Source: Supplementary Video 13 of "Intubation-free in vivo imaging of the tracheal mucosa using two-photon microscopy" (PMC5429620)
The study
The authors build a microscope stage and an adjustable window that holds the surgically exposed trachea from the sides, so that its lining can be filmed by two-photon microscopy in living, anaesthetised, spontaneously breathing mice without a tube in the airway.

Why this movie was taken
It is the second of two example recordings made to examine inhaled-type particles at the airway surface with the tube-free setup. Fluorescent 0.5 µm polystyrene beads were instilled through the mouth and throat into a UBC-TdTomato mouse before the trachea was prepared. Yellow shows beads and bead aggregates; red is TdTomato, showing the apical layer of the epithelium. There is one panel, a single optical plane recorded at video rate rather than a z-stack, so objects outside that plane are not seen. Breathing can shift the whole image slightly. The printed clock (h:mm:ss) runs from 0:00:00 to 0:00:35 over 309 frames, roughly 0.1 s apart if evenly spaced. Scale bar 100 µm. The direction of the head is not stated.

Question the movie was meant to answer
What happens to the beads at the epithelial surface over this period, and how do individual beads and aggregates behave?

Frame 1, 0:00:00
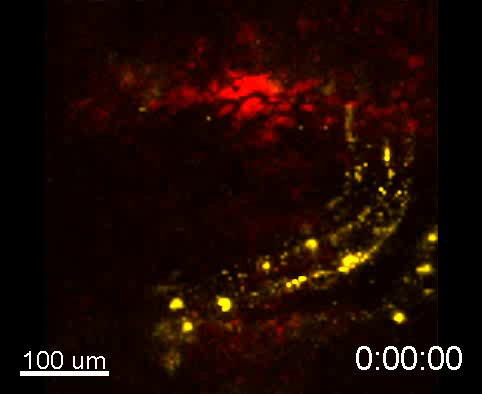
The tracheal epithelium is a self-cleaning surface. Ciliated cells, interspersed with secretory cells, beat in a thin liquid layer, while secreted mucins form gel strands or patches that trap particles. In a healthy trachea, coordinated beating carries this load toward the larynx to be swallowed, typically at micrometres to tens of micrometres per second or more. The instilled beads stand in for inhaled particles, so their paths over 35 s will test whether transport is active, whether it is uniform, and whether free beads and aggregates travel alike.

At the start, the mucosa already holds beads in very different states. TdTomato shows a cluster of apical cells along one side, with fainter epithelium elsewhere, probably because the curved airway wall crosses this single plane only in places. Beads lie as fine points and as compact clumps roughly 10–15 µm across, far larger than one 0.5 µm bead, so many have aggregated. Many line up along a curved band several hundred micrometres long, with clumps strung along it. Mucus strands gathering beads could produce this, but mucus is unlabelled, and flow lines or the contour where plane meets surface could look similar. One frame cannot show which beads are moving.

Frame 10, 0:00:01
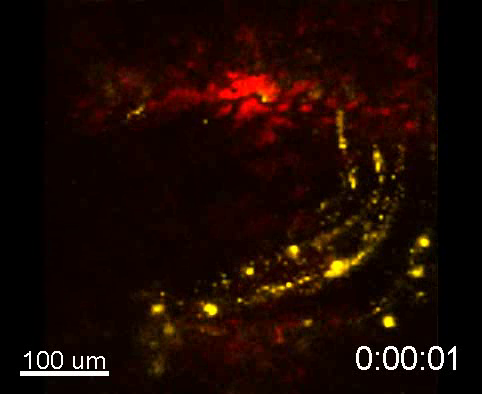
Mucociliary transport is active: the particle load slides across an epithelium that stays almost still. The larger aggregates travel about 10–20 µm in roughly a second, while the TdTomato-bright cells move less than 2 µm. That is slower than the roughly 55 µm/s (3.3 mm/min) reported for the ventral wall of the mouse trachea (PMC8959816), though preparations differ. Breathing would shift cells and beads together, so this is real transport, most likely driven by cilia, though the cilia themselves are unlabelled.

The curved band keeps its shape as it moves, and its steep limb is carried mostly sideways. That argues against my earlier alternatives of fixed flow lines or a contour of the plane, and favours beads held in a mucus strand or sheet. Speed is uneven: aggregates at the leading end cover up to about 20 µm, those at the trailing side about half that, so the load is being stretched or sheared, probably by locally unequal ciliary drive. A lone bead near the bright cells creeps only about 3 µm, so it is poorly coupled to the moving layer. The finest beads change too much between frames, some perhaps crossing the plane, to compare their speed.

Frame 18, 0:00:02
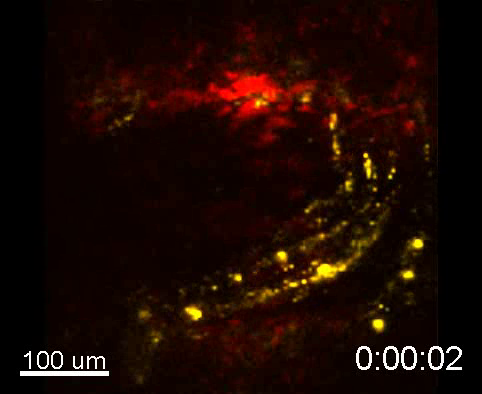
Mucociliary transport continues at a similar pace, without obvious pauses, as expected if many cilia, beating much faster than once per second, sum into near-continuous drive. Aggregates along the curved band advance about 13–19 µm in roughly a second, and those in the group trailing behind it about 7–12 µm, while the TdTomato-bright cells stay almost in place.

Two aggregates keep their spacing and finer strings of beads shift alongside the clumps, so probably a shared mucus gel, rather than particle size, sets their speed. The deformation is not simple stretching: the brightest aggregate falls a few micrometres behind the clump ahead, while that clump gains slightly on the dimming one at the front, which may be leaving the plane. A bead string across the field, beside the epithelium, also moves about 20 µm the same way. The lone bead between it and the bright cells is not fixed but creeps about 4 µm downstream and away from the cells, flickering as it goes. It is probably held low or loosely tethered, outside the fast-moving layer.

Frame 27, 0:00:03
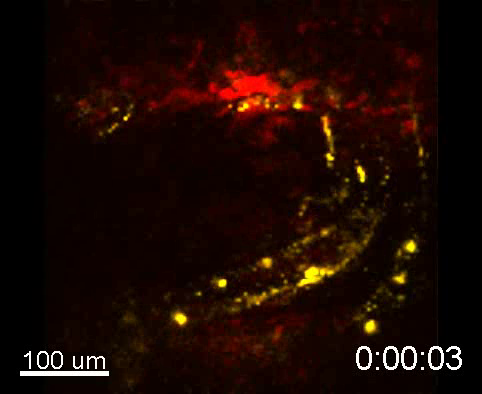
Mucociliary transport runs at a steady pace, with no pause or surge, and the load now looks less like one stretching sheet than like two rafts moving at different speeds. The four clear aggregates of the curved band advance about 15–19 µm in roughly a second and nearly hold their spacing, so the slight stretching seen within the band earlier has almost stopped. The trailing three also keep formation but cover only 8–10 µm, and the gap between the groups widens by about 6 µm. Particles of similar size thus travel at different rates, supporting unequal local drive or separate mucus pieces rather than size control.

The finer bead strings near the epithelium move around 10 µm in the same direction. A bead patch bordering the TdTomato-bright cells drifts along too, so transport also reaches this margin. The brightest aggregate lengthens along the band, perhaps as a loose clump deforms or tilts through the plane.

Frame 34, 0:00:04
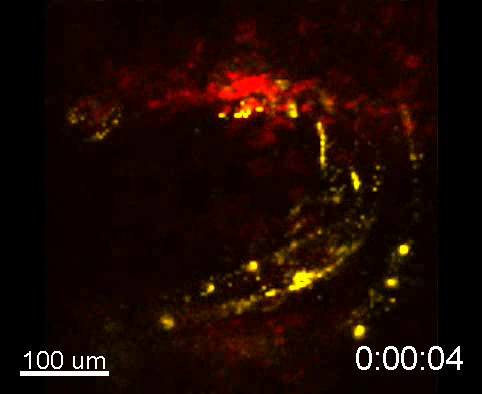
Mucociliary transport keeps a steady direction, but its speed now looks graded across the surface. Over just under a second, the front three aggregates of the curved band advance about 15–16 µm and the brightest about 12–13 µm. In the trailing group, the clump farthest from the TdTomato-bright cells covers about 14 µm and the one nearest them about 9 µm. That group is slowly spreading and its gap to the band has stopped widening, which weakens my two-raft reading and fits a sheared, continuous or loosely linked mucus layer.

Near the epithelium, the upright bead string moves about 7 µm with little deformation, as expected if mucus holds its beads together. Beads bordering the TdTomato-bright cells drift forward and slightly away from them, so they are not firmly stuck. The brightest aggregate alternates between rounded and elongated within fractions of a second, so its earlier lengthening was probably changing overlap with the plane. The dimming lead clump is probably leaving the plane too.

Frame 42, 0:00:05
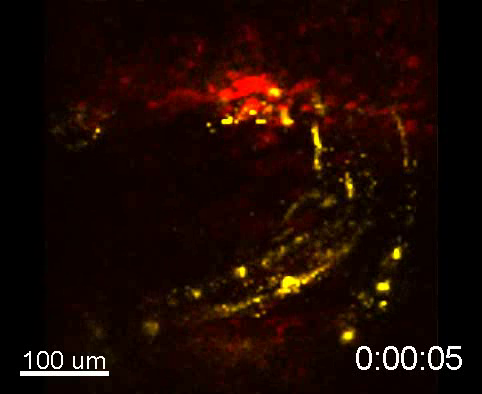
Mucociliary transport continues in the same direction at much the same pace, and the drive still looks continuous. In the curved band, the brightest aggregate and two smaller ones advance about 15–16 µm in just under a second and keep formation, while the dim lead clump covers slightly more. In the trailing group, the clump farthest from the TdTomato-bright cells moves about 14 µm and the one nearest them about 8 µm, so the shear persists.

The upright string moves only about 7 µm and drops farther behind the band, yet it and an arched line of fine beads keep their shapes. Mucus is therefore probably cohesive within strands and looser between them. Distance from the bright cells cannot be the whole explanation: the loose bead patch downstream, also beside the epithelium, moves roughly 13 µm as it dims. Locally varying ciliary drive fits better, though height above the cilia could contribute. An aggregate overlapping the bright cells also shifts about 13 µm while they stay put, so transport reaches that patch of epithelium.

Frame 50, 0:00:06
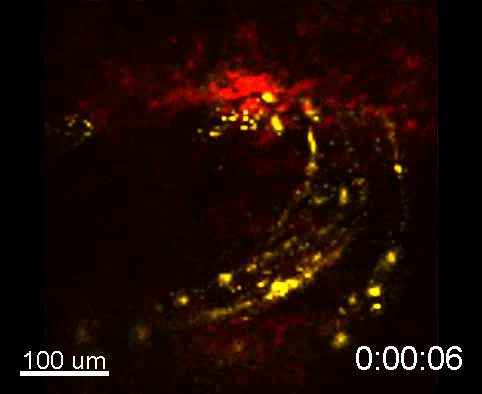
Mucociliary transport keeps its pace and direction, while its mucus load, probably gel strands, is gradually reshaped. In the curved band, two smaller aggregates advance about 17–20 µm in roughly a second, the brightest about 13 µm and the trailing clumps about 8–12 µm, so shear persists.

The upright bead string near the epithelium moves only about 6 µm, yet the arched line of fine beads below it straightens and comes into line with the string's lower end, so the two now look like one curved strand. That corrects my note that the arch holds its shape. Mucus being drawn out between slower and faster regions could do this, though the plane may simply be showing more of an existing strand. A short rod of beads near the bend moves about 12 µm, more along the curve than across it, so local direction may vary as well as speed.

Beads at the TdTomato-bright cells also advance, roughly 10–14 µm, while the cells stay put. The string's slowness is therefore not a general effect of the epithelial margin.

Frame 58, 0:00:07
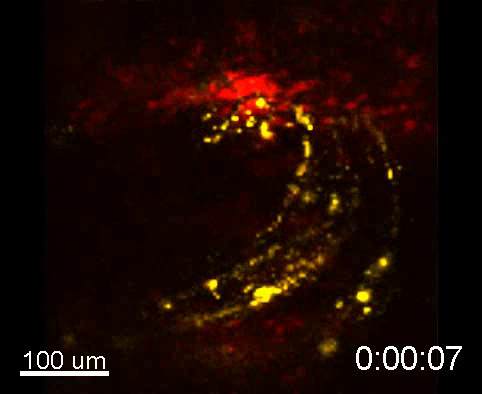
Mucociliary transport speeds up slightly across much of the field, and the strand that had lagged shares in it. The upright bead string near the epithelium advances about 11 µm in roughly a second, up from 6–7 µm, mostly along its length, while its lower part moves sideways and breaks into visible clumps. It still lines up with the arched line of fine beads, which supports one curved strand that is deforming, though neither the mucus nor its stretching is seen directly. Its lag has not closed, because the faster aggregates quicken too.

The curved band's main aggregates advance about 16–20 µm and nearly hold their spacing. The trailing clumps farther from the TdTomato-bright cells cover about 14–16 µm and the nearest only about 9 µm, so the shear persists. Beads beside the bright cells move 8–14 µm, while the cells barely shift. A shared rise with preserved differences fits a brief general increase in drive on top of lasting local differences, although a small part is breathing shift.

The outer bead line moves largely across its own length, and beads at the epithelium go downstream too. This makes a closed swirl unlikely: the arc is being carried along rather than tracing the flow.

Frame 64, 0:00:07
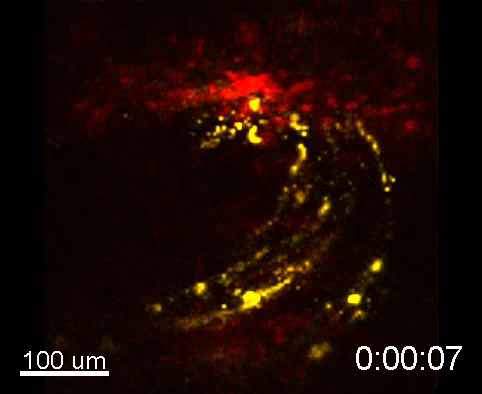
Mucociliary transport continues downstream, and the mucus load is being sheared even over short distances. In about 0.7 s, the brightest aggregate and the clump ahead both advance about 13–15 µm and the trailing group about 9–11 µm, so the band keeps formation while its followers lag. Beads behind the brightest aggregate now lie in a narrow streak attached to it, as if carried in one drawn-out mucus thread, though the thread itself is unlabelled.

Near the epithelium, the aggregate touching the TdTomato-bright cells moves about 7 µm, while a larger one just off them covers about 14 µm and bends into a hook. The cells shift less than 1 µm. Slower transport close to the cells could shear or turn a soft aggregate this way, though tilting through the plane could also change its outline.

The upright string advances about 7–9 µm, so it still lags behind the band. Its pieces look joined, separate, then joined again within this interval, so the clumping I described as breakage was probably changing overlap with the plane.

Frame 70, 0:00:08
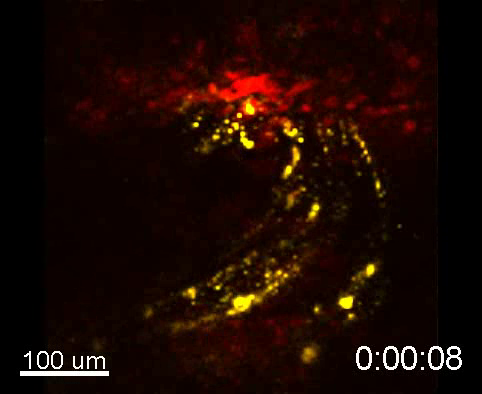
Mucociliary transport keeps its direction and overall pace, and the beads look loosely packed rather than fused into rigid clumps. In about 0.7 s, the brightest aggregate and the clump ahead advance about 11–13 µm and the trailing group about 7–10 µm, so the shear is milder than just before.

Near the TdTomato-bright cells, the hooked aggregate moves about 12 µm while it opens from a C into a J, then into a short row of distinct beads. The aggregate touching the cells covers only about 6–7 µm. Probably, soft mucus holding the hook is being drawn out between slower and faster layers, though changing overlap with the plane could contribute. The upright string moves about 8 µm and largely keeps its shape.

The streak behind the brightest aggregate alternates between a continuous line and a broader scatter of separate beads, so my reading of it as one drawn-out thread was too strong; a wider, patchy mucus raft fits as well.

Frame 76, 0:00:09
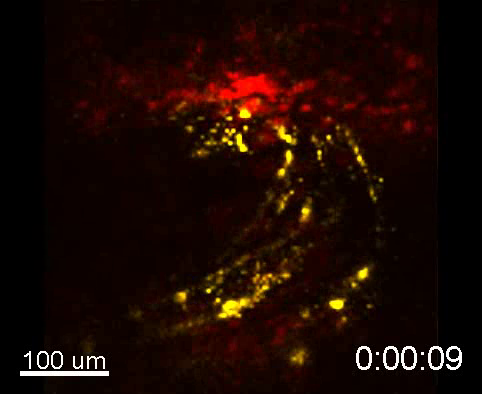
Mucociliary transport continues downstream at a similar pace, and the sharp speed contrast beside the epithelium has faded for now. Over about 0.7 s, the aggregate touching the TdTomato-bright cells moves about 8–9 µm and the formerly hooked one just off them about 7 µm, while the cells shift only slightly. The hook is again a compact, short rod with beads scattered beside it, so it did not keep being drawn out. That weakens my idea of steady shear stretching it; brief local differences in drive, or changing overlap with the plane, fit better. The aggregate also shifts slightly away from the cells, so it does not look firmly attached there.

Elsewhere the load is still unevenly driven: the brightest aggregate advances about 13–14 µm, the trailing clumps about 10–12 µm and the upright string about 7 µm. The fine beads travel with the brightest aggregate as a broad, patchy field, which supports a shared mucus raft over a single thread. The dim leading clump fades further, probably leaving the plane.

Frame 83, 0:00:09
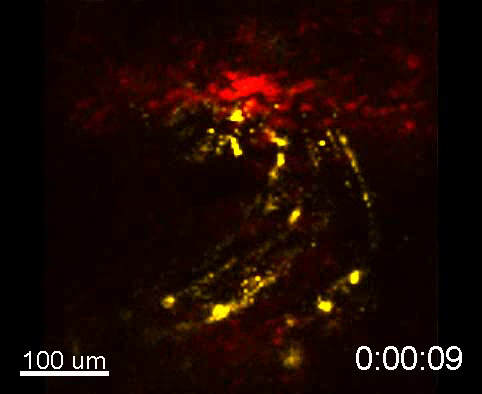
Mucociliary transport continues in the same direction, and the load is still being sheared, because neighbouring pieces travel at different rates. In about 0.8 s the brightest aggregate advances about 13 µm, the clump ahead of it about 16 µm, the trailing clumps about 8–14 µm and the upright string about 9 µm, while the TdTomato-bright cells hardly move.

Between the slower string and the faster raft, the short bead rod covers about 13 µm and tilts, its raft-facing end leading. That is how an elongated clump should turn in a mucus layer with such a speed gradient, though changing overlap with the plane could contribute.

Beside the epithelium, the aggregate touching the cells now advances about 9–11 µm, slightly ahead of the rod just off them at about 7–8 µm. Their earlier order has reversed, which argues against my idea of a permanently slow layer close to the cells and favours local, changing ciliary drive or mucus coupling.

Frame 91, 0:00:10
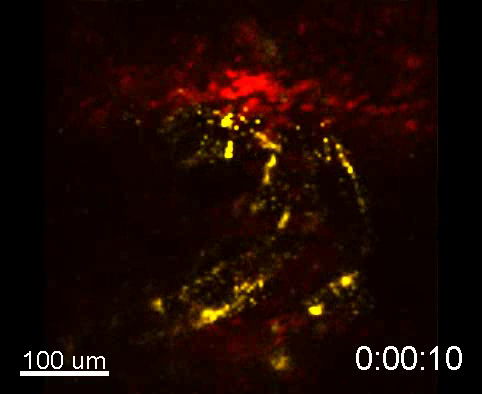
Mucociliary transport holds its direction and pace, and the load is now driven more evenly. In about 0.8 s the brightest aggregate, the dim clump ahead of it and the trailing pair all advance about 10–12 µm, and the upright string about 10 µm, while the TdTomato-bright cells barely shift. The band and trailing group therefore nearly keep formation, so the shear between them is not a fixed property of the surface; locally varying ciliary drive or mucus coupling still fits best.

Short-range shear persists. Just off the cells, the short rod swings progressively upright, its outer end covering about 12 µm and its inner end about 7 µm. Yet the aggregate touching the cells moves about 11–12 µm, so speed does not simply rise with distance from the epithelium. That aggregate intermittently resolves into separate beads, which supports loose packing in mucus, though changing overlap with the plane contributes. Fine beads beyond the upright string advance about 16 µm, again without a size rule.

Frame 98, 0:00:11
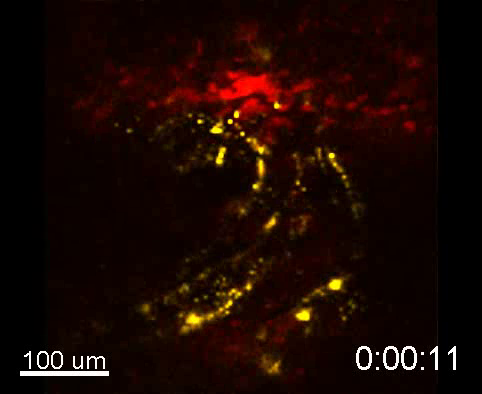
Mucociliary transport keeps its direction and moves somewhat faster, most of all in mid-field. In about 0.8 s the brightest aggregate advances about 18–22 µm, the trailing clumps about 13–15 µm, the short bead rod near the upright string's lower end about 14 µm and the string itself about 13 µm, while the TdTomato-bright cells stay put. The slow side has quickened but not caught up. The progress is gradual, so it looks like sustained drive rather than a jolt from breathing. The trailing pair still nearly keeps formation, with a line of fine beads between its members, so a shared mucus strand probably couples them.

Beside the epithelium, the aggregate touching the cells moves about 13 µm, partly away from them, and the short rod just off them about 10 µm. This rod, upright a moment ago, now leans the other way as its outer end runs ahead, so the same shear is still turning it. The outward drift suggests the mucus moves obliquely to this margin. Fine beads behind the brightest aggregate look more like separate beads in a curved tail, but this pattern has alternated before.

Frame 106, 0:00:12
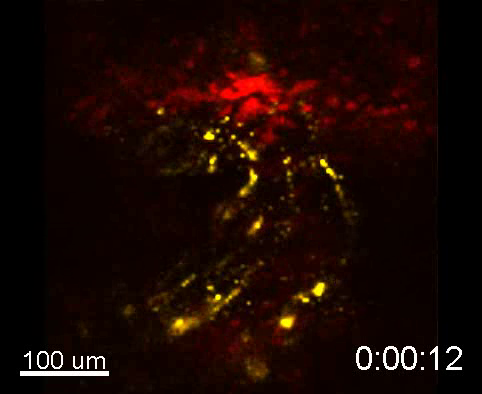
Mucociliary transport keeps its direction and quickened pace, and uneven drive now visibly bends a bead strand. In roughly 0.9 s, the upright string's end nearest the epithelium advances about 13 µm and its far end about 17 µm, so it curves progressively into a hook without breaking. This supports a flexible, cohesive mucus gel holding its beads, although the gel is unlabelled.

Speed is again broadly graded. Beads near the TdTomato-bright cells cover about 11–14 µm, while the mid-field aggregate and those of the curved band and trailing group cover about 17–20 µm. Direction differs too: beads near the cells move more obliquely away from them. Because this gradient has weakened and returned, changing ciliary drive or mucus coupling remains more likely than a fixed slow zone.

The trailing pair keeps its spacing and now matches or slightly exceeds the brightest aggregate's speed, so "trailing" describes position, not consistently slower transport.

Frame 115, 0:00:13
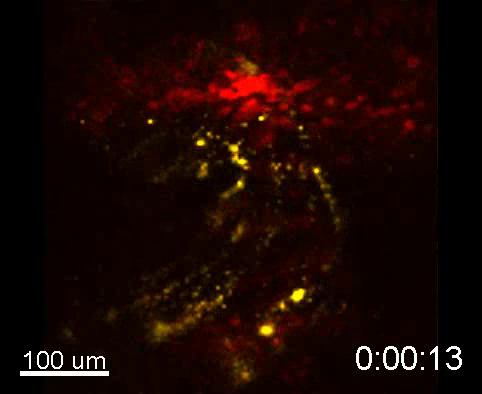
Mucociliary transport has quickened on the side away from the TdTomato-bright cells, while the side nearest them keeps its pace, so the shear has increased. In roughly 0.9 s, the trailing pair advances about 23–25 µm, the mid-field aggregate about 22 µm and the brightest aggregate about 21 µm. Compact clumps just off the cells and the upper end of the outer arc cover only about 12 µm, and the cells stay put.

The hooked strand responds as a flexible, loosely held gel would: its far end moves about 20 µm and its near end about 15 µm, so it swings to lie more along the direction of transport. The lag is not uniform at the margin, because a lone bead near the fainter epithelium moves about 17 µm. Locally varying ciliary drive or mucus coupling still fits best.

The brightest aggregate progressively blurs and dims, and clumps behind it become less distinct. They are probably shifting out of the plane, although loosening of the raft is also possible.

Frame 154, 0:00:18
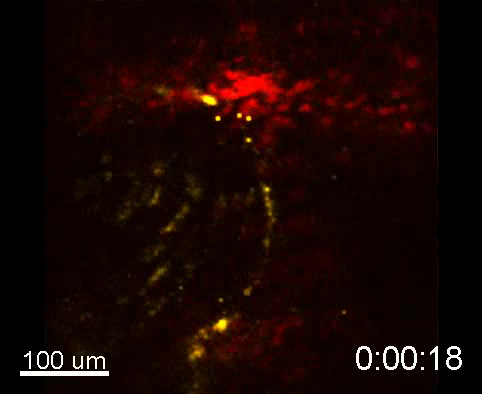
Mucociliary transport carries the load steadily downstream and clears much of it from this optical plane. Over about 4.5 s, the trailing pair travels roughly 85–95 µm, easing from about 24 to 18 µm/s. Its rear clump gains on the front one, narrowing their gap from about 54 to 43 µm, so the pair no longer keeps its spacing. Their shared mucus, if it links them, is probably being compressed as the front slows.

Shear remains: the outer arc's end nearest the TdTomato-bright cells advances about 60 µm and its far end about 80 µm, swinging it upright without obvious breakage, as expected of a flexible strand.

An aggregate crosses the edge of the bright cells at a steady 12–13 µm/s, sharpening as it probably enters the plane. These cells therefore do not block transport. The curved band fades almost completely while the cells stay sharp and still, which favours mucus leaving the plane along the curved wall over a focus shift, though dispersal may contribute.

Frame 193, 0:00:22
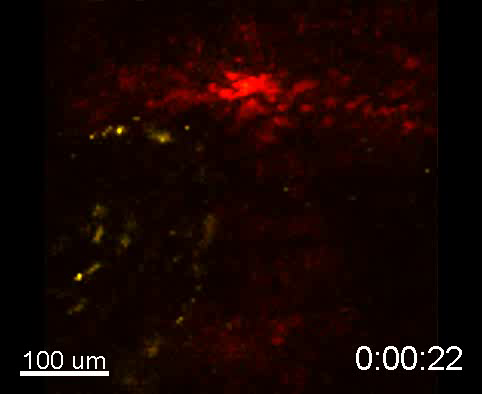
Mucociliary transport continues downstream and leaves the surface behind it nearly clear of visible beads. Over about 4.3 s, the aggregate beside the TdTomato-bright cells moves off them by about 68 µm (16 µm/s), while the arc's nearer end covers about 73 µm, its far end about 82 µm and the rear clump of the trailing pair about 83 µm. Farther downstream in mid-field, the remains of the upright string and the short rod beside it run at about 22–26 µm/s and overtake slower clumps nearer the epithelium. The speed gradient is therefore as strong as before, and speed rises along the course as well as across it. Locally stronger ciliary drive downstream, or mucus lying higher above the cilia, could do this. The arc is carried almost intact, as a cohesive mucus strand would be.

Paths differ in direction too: beads near the bright cells travel more obliquely away from them, so the load narrows slightly across the flow. Local ciliary orientation, mucus tension or wall curvature could each cause this.

One isolated bead behind the arc moves about 15 µm/s, close to the aggregates, again arguing against size control. The arc and rear clump dim, and the epithelial aggregate turns diffuse while the clump ahead resolves into beads at nearly unchanged spacing, more likely changing overlap with the plane than dispersal.

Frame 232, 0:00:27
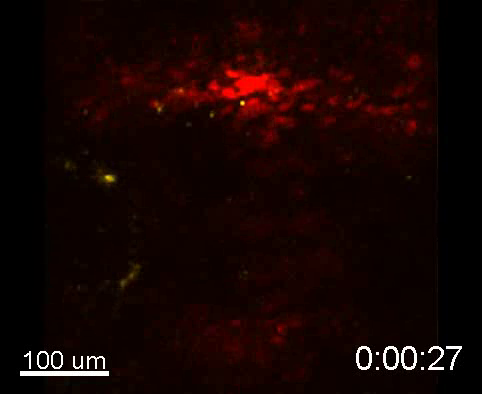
Mucociliary transport continues without a visible pause, but the cleared surface is not free of particles. From about a second into the interval, small beads appear in the plane over the TdTomato-bright cells, and most are carried off downstream at roughly 13–15 µm/s. Fainter beads along the neighbouring epithelium also drift downstream, so my earlier picture of a nearly clear surface was too simple. Cilia are probably sweeping in stragglers from upstream or from outside the plane.

One bead signal behaves differently. It flickers over the bright cells for about 4 s yet shifts only a few micrometres, while other beads pass it. It is most likely one bead held near the surface, by a cell, a mucus tether or a spot with weak ciliary drive, which the movie cannot separate.

Over about 4.3 s, the aggregate that left the bright cells advances about 76 µm and the clump ahead about 67 µm. The near end of the arc covers roughly 100 µm, so the speed contrast persists, although this end is blurred. The arc tilts and its visible part shortens, more likely leaving the plane than breaking.

Paths still converge slightly: those near the cells run more obliquely away from them than those in mid-field. The last remnants of the curved band fade or leave the field. Free single beads move nearly as fast as the aggregate, again arguing against a strong size effect.

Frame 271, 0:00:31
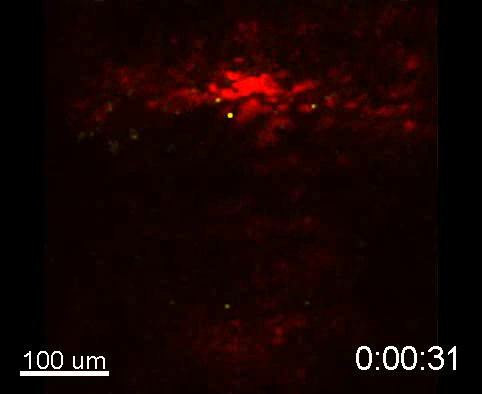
Mucociliary transport now exports the last large pieces of the original load, while small beads keep arriving behind it. The aggregate that left the TdTomato-bright cells drifts at roughly 20 µm/s, softens and dims, and disappears at the field edge. The arc's remnant moves somewhat faster, about 23–26 µm/s, and fades as it nears the same edge, while the cells stay in place.

Two small loose clumps along the fainter epithelium keep nearly constant spacing for about 3 s at 14–15 µm/s, so mucus may link them, although shared local drive would do the same. They move more obliquely away from the cells than the aggregate does.

The bead signal held up over the bright cells starts to creep, covering about 17 µm in 4.5 s, roughly 4 µm/s. It moves away from the cells and even slightly upstream, across the course of its neighbours. A bead on a slow or tethered patch of surface would do this; a bead riding the moving mucus would not.

Single beads appear near the bright cells and across the field, often for only a few frames. One remains traceable beside the cells at about 10–15 µm/s, similar to the nearby clumps, so for free beads location still explains speed better than size. Fresh beads probably come from upstream, with many crossing this thin plane only briefly.

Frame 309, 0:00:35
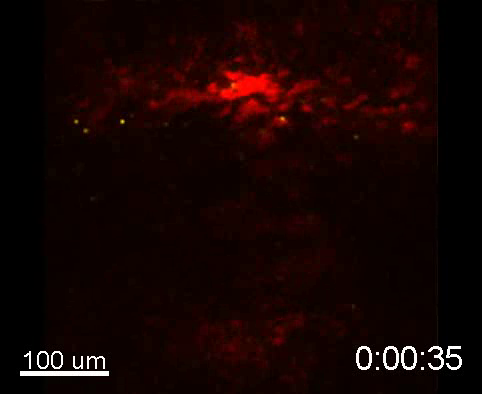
Mucociliary transport is still running as the recording ends, now carrying scattered single beads instead of the cleared aggregates. One bead leaving the TdTomato-bright cells stays traceable for about 3.5 s, moving downstream and obliquely away from the epithelium at about 13–14 µm/s. On each side of the bright cells, a second bead follows a first after roughly 2–3 s along a path within about 5–10 µm of it, at a similar speed. Such repeated paths suggest that local ciliary orientation is stable over seconds.

On the upstream side of the bright cells, one of these beads fades, brightens sharply and fades again on the way. Many brief appearances are therefore probably shifts in depth through the plane, and disappearance alone does not prove clearance.

The bead held up at the bright cells moves on at about 6–7 µm/s, away from them and across the general course, then fades after about a second. No bead stays fixed to the end, but retention for many seconds does occur. Most beads and aggregates thus travel at speeds set by where they are, as expected if cilia and a shared mucus or liquid layer, more than particle size, set the pace; the exception is a bead that the layer does not grip.

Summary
The mouse tracheal epithelium clears particles by mucociliary transport: in other work, beating cilia drive mucus and liquid toward the larynx. Here cilia and mucus are unlabelled and the head direction is unknown, so only the beads' shared course is seen. From 0 s, bead aggregates, fine strings and single beads move one way past nearly still TdTomato-bright cells, mostly at about 7–20 µm/s, without a visible pause. The load is sheared throughout: beads near the bright cells and upstream are slow, those farther downstream in mid-field faster. From about 11 to 13 s the trailing pieces quicken from about 12 to 24 µm/s, partly because they enter this faster region, and one strand bends into a hook without breaking, as flexible mucus probably would. Between 13 and 31 s the large pieces, some now at 22–26 µm/s, leave the field or fade from the plane. From about 22 to 35 s sparse single beads keep arriving, mostly at 10–16 µm/s, so transport outlasts the main load. Much of the fading is probably movement in depth.

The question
The movie answers this partly. It clearly shows that beads are carried along the surface continuously: the brightest aggregate advances about 70 µm between 0 and 5 s, similarly to 9 s, and further to 13 s, while the epithelium stays put. In the paper's intubated companion recording (Supplementary Video 11), beads stay in place instead. Aggregates and strings mostly travel as cohesive groups, bending and shearing; single beads move at broadly similar speeds, with no clear size effect. Streams and rafts moving at different rates are also described in mouse trachea elsewhere (PMC8959816). Not every bead is swept along: one near the cells creeps at only about 4–5 µm/s in the first 2 s, and another bead signal lingers over them from about 22 s, then creeps off across the flow by about 32 s. By 35 s only scattered beads remain visible. One plane cannot separate clearance from depth changes, show how beads are held, or reveal whether they reach the larynx.

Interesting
Speed depends strongly on place: in mid-field it rises from about 11 µm/s upstream to over 20 µm/s downstream, while near the cells it stays around 11–16 µm/s. At fixed places speed changes less, rising roughly 15% between the first 6 s and 10–14 s. Ciliary drive, mucus coupling or height above the cilia could vary. I am confident of the pattern, unsure of its cause; fast volumetric imaging with labelled cilia and mucus could separate these.

Strings bend and rotate while staying visibly coherent, notably at 11–13 s and in the outer arc to 22 s, and some lie across the flow. They may be beads trapped in elastic mucin strands; in larger animals, mucin bundles also turn across the flow (PMC10661087). I am moderately confident; mucin labelling, or a mucolytic that should disperse the strings, would test this.

Paths stay consistently more oblique near the bright cells than in mid-field, and late single beads repeat nearly the same courses on both sides of the cells (31–35 s). Local ciliary orientation may be stable even where speed varies. Confidence in the paths is good, in the cause low; staining of ciliary basal-body orientation in the same region would test it.

